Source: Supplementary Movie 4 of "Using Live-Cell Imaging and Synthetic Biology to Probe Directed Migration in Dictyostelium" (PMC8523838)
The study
A review with practical advice on imaging, acutely perturbing and quantifying the signalling and cytoskeletal networks that drive cell migration in the social amoeba Dictyostelium discoideum. Fluorescent biosensors are used to follow these networks in single living cells.

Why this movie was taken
It is an example dataset for displaying and measuring biosensor signals along the edge of a cell. It shows an AX3 cell by scanning confocal microscopy, in a single panel with two merged colours. Green is RBD, a Ras-binding domain that binds active Ras (Ras-GTP); magenta is LimEΔcoil, which reports polymerised actin (F-actin). Unbound sensor also gives a signal in the cytoplasm, which does not indicate activity. Overlap of the two colours looks whitish. No drug, stimulus or mutation is stated. There are 77 frames; the printed clock runs from 00:00 to 05:05 (read as min:s, so about 4 s per frame). Scale bar 5 µm.

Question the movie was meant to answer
Where in the cell do the Ras and actin reporters appear, how do they relate to each other and to cell shape, and how does this change over time?

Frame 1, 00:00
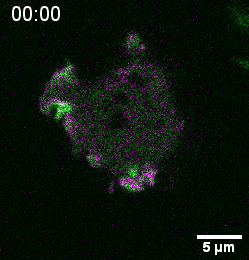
This *Dictyostelium* amoeba moves and feeds by pushing out actin-filled protrusions, and at this moment it is active at several places rather than committed to one front. In work on these cells, Ras switches on in membrane patches, acting through PI3K, TORC2 and Rac to promote branched actin assembly, while myosin II and PTEN restrain the rest of the cortex. Such patches can arise spontaneously, without chemoattractant. RBD reports Ras-GTP and LimEΔcoil reports F-actin, so the movie can test whether the two coincide, and whether they track protrusion, along the cell edge.

Here, Ras activity is strongest in the notch beneath a curved, lobed protrusion on one flank. A second protrusion, about a quarter of the perimeter away, has an F-actin-rich rim with a compact RBD spot just behind it, so the reporters are adjacent but not identical in distribution. A knob on the far side and small bumps carry weaker signal of both, and the remaining cortex is quiet. The dim body signal is mostly unbound sensor, excluded from dark areas that are probably vacuoles or other organelles. AX3 cells are strong macropinocytosers, so the notch and the inner spot may be cups seen in section, but one optical plane cannot settle that.

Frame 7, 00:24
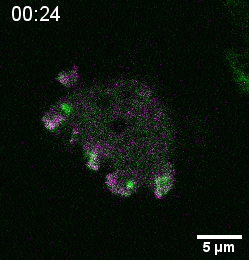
The amoeba is concentrating its activity on one side: the knob on the far side has left the plane within about 8 s and the quiet cortex there has drawn inward by about 1.2 µm. Myosin II contraction could do this, but the whole cell section also shrinks by about 15%, so part of the body may be lifting out of the plane.

The flank notch now looks more like an endocytic cup. RBD formed a ring around a dark centre at 4 s, then condensed into a compact spot just inside the F-actin-rich tip. From 8 to 24 s the spot loses about a third of its RBD, while F-actin on it falls to the cytoplasmic level. This fits a small macropinosome closing and keeping Ras-GTP on its membrane as its actin coat disassembles, but internalisation is not proven. The flank's other horn rounds into a separate F-actin-rich knob by 20 s.

The second protrusion has split into two lobes. RBD spots come and go behind one, but a spot that appears on its rim at 16 s persists and lies slightly farther in by 24 s; the other lobe, at first mostly F-actin, gains RBD. Between this pair and the flank, a small bump enlarges from 20 s with both reporters. Ras and F-actin thus share active regions without matching point for point.

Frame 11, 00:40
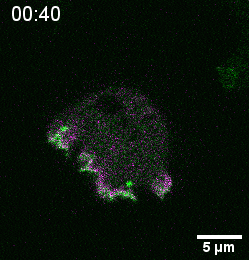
The amoeba is gathering its Ras and actin activity into a nearly continuous active margin on one side, while the quiet cortex opposite draws in by about another 1 µm. The middle bump brightens with RBD until about 32 s, then its signal resolves into thin, angled bands carrying both reporters, and by 40 s F-actin links it to the neighbouring lobe. Such bands could be ruffles or cup walls cut by the optical plane.

In the flank protrusion, the old RBD spot fades over about 8 s, as expected if Ras-GTP is lost from a closed macropinosome, though drift out of plane would look similar; the detached horn beside it has also left the plane by 32 s. At 36 s a new RBD patch appears in the same protrusion and spreads along its edge, so the region can fire again quickly.

In the neighbouring lobe, the RBD spot that began on the rim persists throughout, just inside. Its RBD stays nearly constant while F-actin on it falls to about the cytoplasmic level by 40 s, as the rim outside thins, turns concave and gains RBD. This order fits a small macropinosome shedding its actin coat before its Ras-GTP, though an invaginated pocket is possible.

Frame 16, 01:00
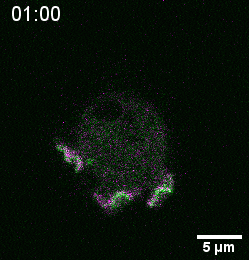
The amoeba is remodelling its active margin into three thin sheets, each carrying both reporters, while apparently finishing an endocytic event between them. In the middle bump, RBD condenses at 44 s into a bright spot with F-actin beside it; the spot then lies just inside with little actin and is faint by 60 s. The older spot in the neighbouring lobe disappears by about 56 s. Both courses fit closed macropinosomes losing Ras-GTP after their actin coat, probably through RasGAPs, though departure from the plane remains possible.

The flank protrusion thins into a blade that briefly joins the bump, then shortens and buckles as the adjoining cell body withdraws, probably by contraction. The bump's own edge has largely gone, so the nearly continuous margin noted earlier was transient. The other two lobes become narrow, bent sheets with RBD strongest at their middle bends. Ras activity and F-actin therefore align closely along these sheets, but separate at the inner spots.

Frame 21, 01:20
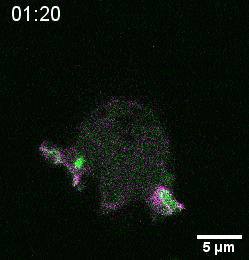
The amoeba now appears to be forming macropinocytic cups at two of its three sheets, while the third shuts down. In the sheet on the far side of the active margin, the RBD-rich bend arches by 64 s and closes into a ring about 3 µm across by 68 s, with Ras-GTP inside and F-actin around it. This nested order fits a cup lined by active Ras and supported by surrounding actin; a smaller lobe beside it, also carrying both reporters, fades within about 8 s. RBD then fills the main cup's centre, perhaps because the cup narrows or its base enters the plane; by 80 s it is a skewed band and an actin-rich point projects outward.

In the flank blade, the inner RBD hook condenses into a bright spot by 80 s, still with some F-actin on it but already less than at 76 s, as in the earlier presumed macropinosomes. The blade's outer tip extends about 1.7 µm.

The middle sheet loses about 40% of its excess RBD within 4 s and most of it by about 72 s, while its F-actin does not fall until after 64 s and is gone only after 80 s. Here Ras activity falls first, as expected if actin assembly loses its upstream drive and existing filaments then disassemble.

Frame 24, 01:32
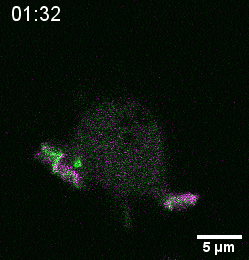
The amoeba is turning its presumed far-side cup into a protruding blade, while the flank keeps an active sheet beside an inner Ras-GTP spot. By 84 s the cup has lost most of its central RBD, with F-actin lingering diffusely at its base. The actin-rich point meanwhile extends about 1.5 µm over 12 s, forming a 4 µm blade in which F-actin reaches the tip and RBD is relatively stronger near the inner end. No bright vesicle-like spot is left behind, so the earlier cup may have unfolded or left the plane rather than closed.

In the flank, the RBD spot shrinks and dims but stays put as the sheet outside it fills into a continuous band. That separation favours an internalised macropinosome, though a connected pocket remains possible.

The middle lobe withdraws after losing both reporters, consistent with contraction once protrusive drive ends. A faint, thin process nearby lacks clear enrichment of either reporter and is possibly a retraction remnant.

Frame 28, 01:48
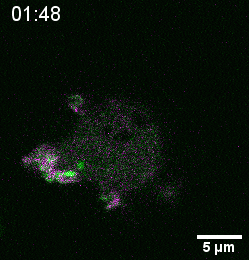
The amoeba is moving its activity to new sites as the far-side blade shuts down. That blade broadens and keeps both reporters until 104 s, then almost vanishes within 4 s. Such an abrupt loss of the whole sheet suggests it left the plane, although rapid disassembly could contribute.

Beside the presumed retraction remnant, the middle region fires again: a short RBD-rich streak with F-actin appears by 100 s, then loses most RBD by 108 s while F-actin remains. This repeats the earlier order, with Ras activity falling before actin. On previously quiet cortex beyond the flank, a knob about 1.5 µm wide emerges with an RBD-outlined rim and F-actin at its base, possibly a new cup.

The flank sheet fans outward, while RBD in its inner limb condenses into a bright bar by 108 s, perhaps another cup forming. The inner RBD spot looks hollow at 96–100 s, then dims without F-actin enrichment, strengthening the case for a macropinosome losing Ras-GTP.

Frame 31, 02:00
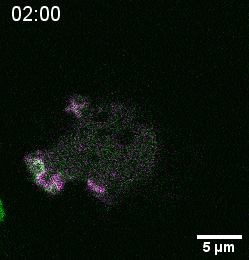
The amoeba is renewing Ras activity at the outer end of its flank while older sites there and elsewhere wind down. The bright RBD bar shrinks by 112 s, and by 116 s both it and the inner spot have gone, leaving only weak RBD at the inner end of the sheet. The spot lasted about 30 s, which fits Ras inactivation on a macropinosome, but it was still clear at 112 s and then vanished within one frame as the flank changed shape, which makes a shift out of plane a serious alternative.

At 116 s a new RBD arc appears about 1 µm behind the flank's outer edge. By 120 s it outlines an elongated loop, probably a cup in section, beside an F-actin-rich lobe.

The knob fills with RBD at 112 s, then loses about half of that within 4 s while its F-actin is unchanged. The middle protrusion draws back into an F-actin band with little RBD. Both fit actin outlasting Ras activity, although the retracting band could also be contractile cortex.

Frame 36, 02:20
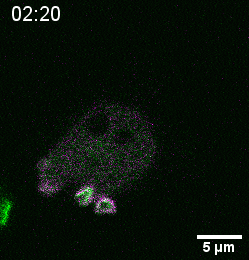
The amoeba is switching off its flank and far knob while it restarts Ras and actin in the middle region, so its front shifts along the edge. The knob collapses within about 8 s, leaving smooth, quiet cortex. In the flank, the RBD loop condenses to a spot by 128 s, then fades, while the F-actin-rich lobe lasts until about 136 s; the edge withdraws roughly 1.5 µm. Actin again outlasts Ras activity, although a cup moving out of plane could contribute.

The retracting middle band regains RBD on its remaining F-actin and by 140 s is a bright 2 µm lobe crossed by RBD-rich streaks. Next to it, the thin process swells into a ring from 136 s, with RBD inside and F-actin outside, probably a macropinocytic cup. My "retraction remnant" was therefore still able to activate.

The neighbouring cell's strong RBD signal probably reflects higher sensor expression, so it cannot be compared as Ras activity.

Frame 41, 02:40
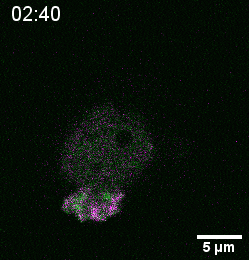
The amoeba is consolidating into a single broad front, as its middle lobes expand and join while the former flank shuts down. The flank loses its remaining F-actin enrichment by about 148 s, and its edge withdraws roughly 2.8 µm over the interval. Myosin II contraction may contribute, but the cell section is now at its smallest, about 60% of its starting area, so some of this may be the body rising out of the plane. A tiny RBD spot there at 148 s brings no protrusion and is gone by the next frame.

The RBD streaks in the middle lobe spread into a branched, broader sheet. The neighbouring presumed cup keeps its ring until 148 s and fills with RBD at 152 s; by 160 s a small RBD spot remains at the same place, set back from the edge, as F-actin on it falls and the lobe outside becomes actin-rich. The cup may therefore have closed into a small macropinosome while the lobe spread past it, though the spot is faint. By 160 s the gap has closed, giving a front about 7 µm wide with F-actin strongest at its outer edge and RBD patchy, partly behind it.

One dark vacuole disappears between 156 and 160 s, possibly a contractile vacuole emptying, though movement out of plane is equally plausible.

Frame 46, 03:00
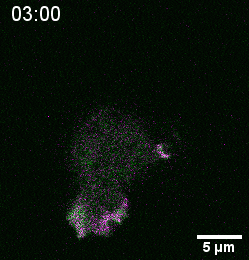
The amoeba is now extending along one axis while a second front starts on its side. The broad front advances about 2 µm in 20 s, and the body elongates and narrows behind it, as expected if cortical contraction pushes cytoplasm into it. The merger was incomplete: a cleft divides the outer edge from 164 s. One lobe keeps broad RBD with F-actin; RBD briefly fills the other before it becomes more actin-rich and notched.

The RBD spot left where the presumed cup was stays nearly still as the front advances past it, with F-actin on it now at the cytoplasmic level. It is bright at 168 and 176 s and gone by 180 s, about 20 s after it condensed. This fits a macropinosome losing Ras-GTP, though its uneven brightness suggests that movement through the plane contributes.

About a quarter of the perimeter away, faint, mostly F-actin signal at 164 s becomes a small knob by 172 s, then a projecting, curved band carrying both reporters, possibly a new cup. So the large front does not suppress activation elsewhere, and here F-actin becomes visible before RBD.

The remaining vacuole vanishes by 172 s, through emptying or drift.

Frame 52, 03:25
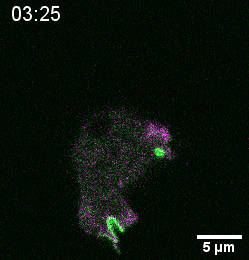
The amoeba is breaking up its broad front and putting its Ras activity into two cups, one of which probably closes. The side band is now the clearest cup so far: by 189 s it is a C open to the outside, with RBD lining the inside and F-actin around it. It nearly closes on itself at 193 s, RBD fills it by 197 s, and by 205 s it is a bright spot about 1 µm across, just inside, with F-actin still overlapping it. This order favours macropinosome closure before the actin coat is shed, though no sealing is seen.

From 201 s an F-actin-rich lobe with little RBD swells beside the spot, so actin there is either outlasting Ras activity or driven without strong local Ras.

At the front, the notch in the second lobe deepens from 193 s into an RBD-lined U. One wall grows into a thin spike about 4 µm long while the other stays short, so this cup remains open. The neighbouring lobe loses its RBD patch by about 201 s, then most F-actin enrichment, and its edge withdraws about 1.4 µm.

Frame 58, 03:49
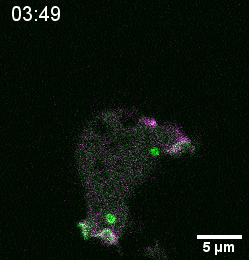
The amoeba now appears to close its front cup, giving the best evidence yet for macropinosome formation. The RBD-lined U narrows by 209 s and becomes a closed ring about 1.2 µm across by 213 s. F-actin overlaps the ring until about 225 s, then falls by nearly half by 229 s while RBD stays almost as bright. The vesicle therefore seems to start shedding its actin coat before losing Ras-GTP; one plane cannot prove sealing.

Outside it, the front fires again: an RBD arc with F-actin lines the edge from 209 s, and a separate sheet carrying both appears at the corner by 221 s. The small knob beside the cup withdraws.

The side spot shrinks slowly and moves about 0.5 µm inward while the lobe outside extends about 2.5 µm, supporting internalisation. F-actin on the spot falls to the cytoplasmic level by 225 s while its RBD stays bright, the same order as at the front. This lobe is mostly F-actin until RBD strengthens along one edge from about 217–221 s. Here actin precedes strong Ras activity, so Ras does not always lead; a Ras-independent route, or Ras activity outside the plane, may have started it.

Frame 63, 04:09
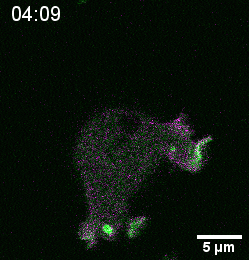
The amoeba appears to complete a second macropinocytic cycle at the front while the two earlier vesicles lose Ras-GTP. The front's RBD arc closes into an actin-coated ring by 233 s and fills with RBD at 237 s. By 249 s it is a bright spot about 1 µm across, with less F-actin around it. The older ring just inside dims at 237 s and is gone by 241 s; the side spot looks hollow at 241 s and is gone by 245 s. They lasted about 25 and 40 s after apparent closure, consistent with local Ras inactivation, although either could have left the plane.

The side lobe extends about 1.7 µm more as RBD shifts to its outer edge, forming a curved blade with F-actin. At the lobe's base a second, smaller RBD spot condenses at 233 s, with F-actin on it, about 2 µm farther out than the side spot; it dims but persists, possibly another small vesicle. Ras activity now accompanies the advance of a lobe that began mostly actin. A mainly F-actin knob also grows on its flank, while the front's corner sheet loses about half its RBD with F-actin little changed.

An apparently detached patch beside the front gains both reporters, possibly an overhanging ruffle joined outside the plane or part of a neighbour.

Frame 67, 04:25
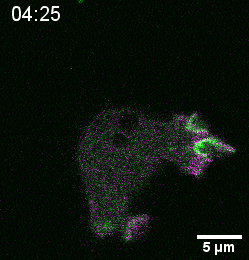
The amoeba is handing its activity from the old front to the side lobe, which builds a new, still-open cup. The blade bends into a hook by 257 s and an RBD-lined C by 261 s, while its outer wall grows into an F-actin-bearing spike that reaches about 2.5 µm farther out. The opposite wall is a blunt, mostly F-actin lobe. Ras-GTP is concentrated in the concave lining, as expected if it marks the cup interior while actin extends the walls.

The neighbouring knob begins mostly actin, gains RBD by 257–261 s and becomes a notched band, possibly another cup. This is a further case of actin preceding visible Ras activity.

At the front, the bright spot shrinks and is diffuse by 265 s as the corner sheet withdraws, fitting Ras inactivation on a macropinosome or drift from the plane. The apparently detached patch loses RBD before F-actin.

The small RBD spot at the base of the side lobe stays in place and fades by about 265 s, roughly 30 s after it condensed. F-actin on it falls at about the same time, so unlike the larger spots it shows no clear actin-poor stage.

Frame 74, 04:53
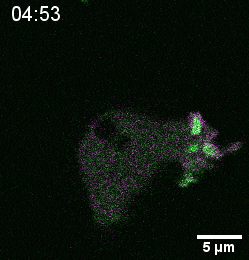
The amoeba is now probably turning its open side cup into two endocytic compartments while a neighbouring cup also closes. By 273 s an RBD-filled pocket has pinched in at the cup's base, and by 277 s it is a separate spot about 1 µm across, still with F-actin on it; by 281 s the outer part has become an oval with RBD inside and F-actin around it. The spot's F-actin then falls to less than half by 293 s and its RBD more slowly, while the oval keeps its actin, as expected if the inner vesicle closed and uncoated first. In other AX cells, cups can close at the base in this way and the membrane left outside can form a second macropinosome (PMC7616836); continuity outside the plane remains possible here. The spike thins, bends and keeps mainly F-actin.

The neighbouring notched band closes into a ring by 281 s, then narrows to a bright RBD bar within F-actin, which supports its being a cup.

The blunt lobe loses much of its actin, but a small RBD-rich tip appears on it at 285 s and extends with F-actin. Here Ras activity appears early.

The old front withdraws about 1.4 µm without clear enrichment. Its "detached" patch joins the body by 273 s before retracting, so it belonged to this cell.

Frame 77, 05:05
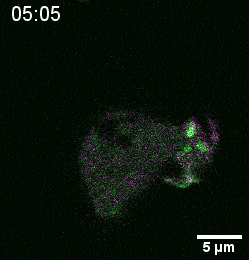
The amoeba ends the movie using Ras and actin to spread a new sheet on its side lobe while earlier cups there mature. The RBD-rich tip lengthens about 1.8 µm toward the cell body by 301 s, then pauses as a curved sheet about 4 µm long. RBD lines much of its convex outer edge, while F-actin is clearest at the tip and base. The sheet nearly encloses the gap beside the body, but RBD on its outer side argues against a simple cup lined by Ras-GTP.

The outer oval condenses to an RBD spot as its F-actin weakens, fitting closure and uncoating. The inner spot, now with F-actin near the cytoplasmic level, holds its RBD at 297 s, then elongates and dims further by 305 s, about half as bright as when it separated. The neighbouring RBD bar shortens but keeps F-actin, while the spike gives way to a faint, mainly F-actin band.

Overall, Ras and actin share active regions, but either can appear first, and RBD often persists on presumed vesicles after actin fades.

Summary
This *Dictyostelium* amoeba repeatedly switches on Ras in small membrane patches. F-actin assembles in the same regions, building lobes, sheets and cups, while unenriched cortex withdraws. In other work, Ras acts on actin partly through PI3K, TORC2 and Rac, and myosin II contracts the rest. Here contraction is only inferred: the cell section shrank from about 160 to 95 µm² by 156 s, regrew to about 150 µm² by 270 s, then shrank again, so vertical movement must explain part of the edge changes.

Several sites were active at first (0–40 s), then three sheets (60–80 s). By 140–160 s the flank was shutting down and the middle lobes were joining into a front about 7 µm wide, which advanced and then broke up by 205 s. From 164 s a side region activated; it became the main site by about 265 s and spread a new sheet until 305 s. Activity therefore moved around the edge rather than holding one stable front, with no stimulus stated.

Many sites became presumed macropinocytic cups. The clearest closed at about 193–205 s (side), 209–213 s and 233–249 s (front), leaving RBD-bright spots that lost F-actin and later faded. One optical plane cannot prove that they sealed.

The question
The movie answers this partly. It clearly shows both reporters in protrusions, ruffles and cups, with little enrichment on the quiet cortex (00:00, 01:20). In cups, RBD lines the inside and F-actin surrounds it (01:08, 02:20); spots just inside keep RBD after F-actin has gone (03:49). Co-enrichment often accompanies protrusion, but overlap is incomplete: at 05:05 RBD lines a sheet's outer edge while F-actin is clearest at its tip and base.

Timing varies. RBD often fades before actin in protrusions (64–80, 108, 128–136 s), but after it on presumed vesicles. Actin sometimes appears before visible RBD (164, 201–221 s). Cause and effect remain unresolved, because nothing was perturbed and vertical movement is unseen.

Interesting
First, on presumed macropinosomes F-actin falls to the cytoplasmic level about 15–30 s after the spot forms (16–40, 76–96, 197–225 s), while RBD is still bright; RBD lasted about 25–40 s in two well-followed cases. I am fairly confident of the order, less of the lifetimes. AX strains lack the RasGAP NF1 (PMC4374526), but in AX2 cells, which also lack it, active Ras stayed on internalised macropinosomes for a median of 12 s (PMC10806400). So lack of NF1 alone would not explain longer retention; late sealing, slow RasGAP action or sensor expression could. Fast 3D imaging with fluorescent dextran, to time true sealing, would test this.

Second, the side site, its lobe and the neighbouring knob begin mostly actin and gain RBD later (164–180, 201–221, 249–261 s). Actin might start without strong local Ras, or promote Ras activation. In other work, PIP3 patches of macropinocytic cells persist without visible F-actin (PMC5154761), so actin is not strictly needed for patch signalling. My confidence is low to moderate, given weak signal and one plane. Volumetric imaging with acute Ras inhibition could separate these.

Third, a large front does not silence other sites (164–180 s), and a withdrawing region can fire again (about 136–140 s). This suggests local excitability with weak long-range inhibition. I am confident of the pattern, not the mechanism. Edge kymographs from many cells, plus optogenetic Ras activation at one site, would test it.

